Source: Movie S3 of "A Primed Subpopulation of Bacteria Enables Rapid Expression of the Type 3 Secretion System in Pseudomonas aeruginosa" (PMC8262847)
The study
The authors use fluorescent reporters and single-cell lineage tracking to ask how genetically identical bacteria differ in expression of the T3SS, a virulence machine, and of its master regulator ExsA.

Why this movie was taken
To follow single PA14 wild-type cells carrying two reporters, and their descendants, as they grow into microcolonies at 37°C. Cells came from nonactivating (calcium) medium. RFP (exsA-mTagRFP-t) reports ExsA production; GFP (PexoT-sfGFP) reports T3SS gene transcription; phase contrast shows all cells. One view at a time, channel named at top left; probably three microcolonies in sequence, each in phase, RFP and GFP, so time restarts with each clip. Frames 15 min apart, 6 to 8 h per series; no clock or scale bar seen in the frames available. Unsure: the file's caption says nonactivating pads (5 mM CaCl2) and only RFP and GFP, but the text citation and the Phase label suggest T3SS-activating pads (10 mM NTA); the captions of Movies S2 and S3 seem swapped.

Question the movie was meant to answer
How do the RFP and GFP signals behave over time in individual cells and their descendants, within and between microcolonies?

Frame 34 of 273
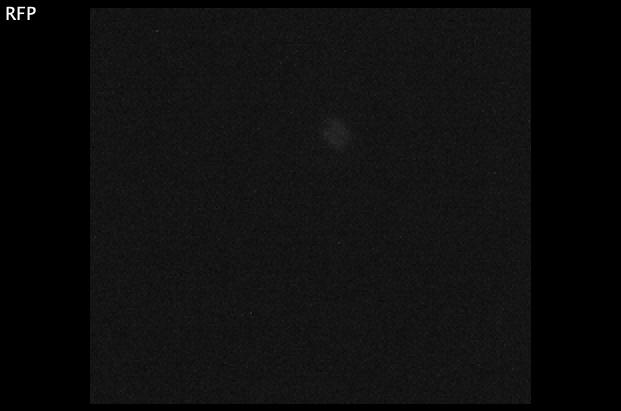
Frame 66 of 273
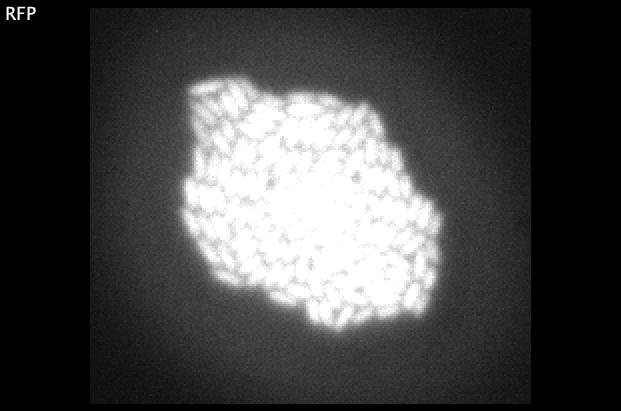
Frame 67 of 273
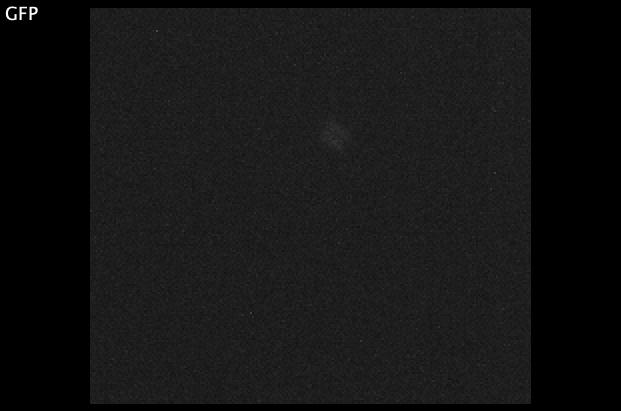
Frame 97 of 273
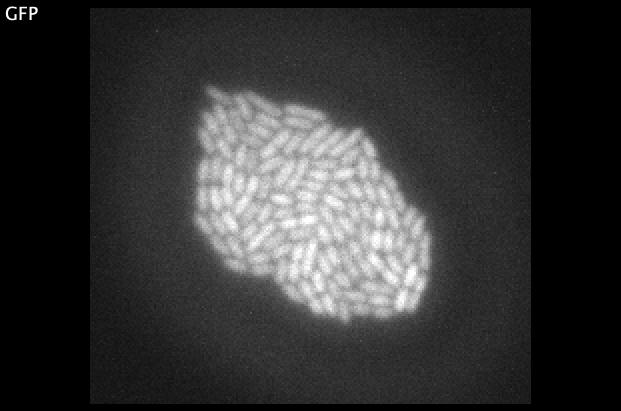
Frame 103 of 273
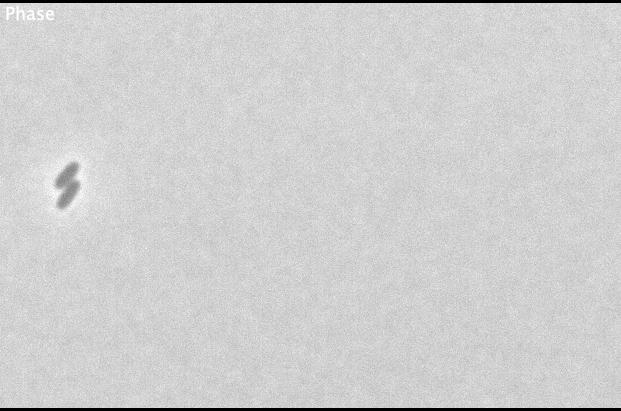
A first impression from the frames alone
Families of one genotype take three different courses: all on, mixed, and near off. Seen: the first family brightens throughout in both reporters, the second splits, and the third reaches about 80 cells with PexoT at its floor. Within the first and third families, relatives look alike. Inference: expression is set mainly by the ancestor's state and kept through many divisions, so variation between families exceeds variation among most kin. Families that rise many-fold and one that stays flat fit a bistable switch better than a simple graded response to the pad.

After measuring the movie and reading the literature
Identical bacterial families differ in switching on virulence
Three example families of genetically identical bacteria switch on a virulence machine throughout, in some branches only, or hardly at all within six hours, as the source paper already reports and counts.

Genetically identical Pseudomonas aeruginosa cells given the same signal for the type 3 secretion system do not all respond. This movie follows three families, one of each outcome, with reporters for the regulator ExsA and its target PexoT.

The observation holds. At six hours median ExsA signal is 185, 78 and 1.8 display units, and PexoT 114, 51 and 18. The first family is tight, the second broad with several levels, the third dim. Between-family differences hold 85-88% of the variance, but in three clips picked as examples.

Could the dim family be an artefact of scaling or of a calcium pad? Its background steps match those of the bright family at the same frames (r = 0.996 and 0.999), pointing to one session and one scaling. A shared pad is inferred, and the mixed family comes from another series.

The interpretation is partly supported. The bright family's founders already carry about three times more ExsA signal, in one family of one; the paper shows this over 99 colonies, and also that mixed and dim founders are indistinguishable. So the ancestor does not set everything. The mixed family splits after founding. In the last frame of the dim family 4 of 88 segmented cells stand out in ExsA, against 0 of 72 a frame earlier, and Movie S1's dim colony grows bright streaks by eight hours. "Off" can mean "not yet", in 2 of 2 dim colonies, though the first rests on one frame.

I tested whether late branches simply repeat the early course after a delay. For ExsA, delay beat a change of gain at 8 of 8 percentile choices, with a delay of 1.7 to 3.1 hours depending on the choice. For PexoT it lost at 8 of 8, and in S1 it did no better than gain overall. The common-course idea therefore stands for ExsA in one colony and fails for PexoT in two. Bistability and cause were not testable here.

The finding is the paper's own. Its text and Figs 2, 3, 4 and 6 define, plot and count the three outcomes, trace on-families to primed mothers, and show unprimed founders adding later on-cells; Figs S1 and S3 give the controls. A follow-up links priming to cAMP and a bistable network (PMC13251382), and the mar operon shows similar sub-lineage memory. Little is left as new.

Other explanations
1. DISPLAY SCALE OR CALCIUM PAD explains OFF: about 3%. Against: ON and OFF share background steps (r = 0.996, 0.999), pointing to one session and one scaling. A shared pad is inferred. Scale relative to MIXED is not established.
2. GRADED RESPONSE with variable gain: about 15%, raised after testing. For: intermediate levels in MIXED; PexoT fitted better by gain than by pure delay. Against: ExsA fitted better by delay; planktonic histogram fits two Gaussians in the paper (Fig 2B).
3. FATE SET STRICTLY BY THE ANCESTOR: about 5%. Against: MIXED splits after founding; late minority in 2 of 2 OFF colonies; MIXED and OFF founders indistinguishable. Weaker form (primed founder gives ON) accepted.
4. LOCAL PAD OR NEIGHBOUR EFFECT: about 3%. Against: bright and dark branches lie side by side.
5. MUTANT OFF FOUNDER: about 2%. Against: OFF is the commonest class in Fig 3C. Late cells argue against it only tentatively.
6. FOCUS, BLEACHING, SATURATION: about 1%. Not tested separately for bleaching; saturation compresses ON RFP late but does not create the difference.

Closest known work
Nearest: PMC8262847, the source (opened): same three outcomes, counted over 99 colonies, with the primed-founder explanation. Left over as new: nothing beyond noting late bright cells inside two illustrated OFF colonies, which its statement that ON cells keep arising already implies.
PMC13251382 (opened, passages): follow-up; cAMP-driven exsA and a bistable ExsA/D/C/E network set the primed fraction. Differs: mechanism, cytometry and cryo-electron tomography.
PMC10359894 (opened, passages): mar operon; sub-lineages with similar activity over several generations. Differs: operon and system.
PMC12456302 and PMC5930308: search openings only, not opened.

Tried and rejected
Common induction course after a pure delay: suggested by one percentile choice in a check (RFP rms 4.5 vs 55 against an unshifted curve, a weak null). Retested in a check with a gain model, eight percentile choices, both reporters and S1; holds for ExsA here, fails for PexoT here and in S1. Withdrawn as a general claim.
Scale or pad artefact: rejected for ON vs OFF, unresolved for MIXED.
First mask script printed nothing; second lost late colony area; first segmentation found 18-27 pieces; replaced by watershed.
Bistability from three selected colonies: cannot be tested. MIXED is broad with intermediate levels, which does not by itself favour two states.
PexoT in late OFF arc: the 4 RFP-high pieces have GFP 21.5-23.7 vs median 18.0, inside the colony's spread (95th percentile 22.6 to its maximum) and confounded by packing, so not claimed.
Dark-branch RFP of 10-14 in MIXED is probably scattered light.

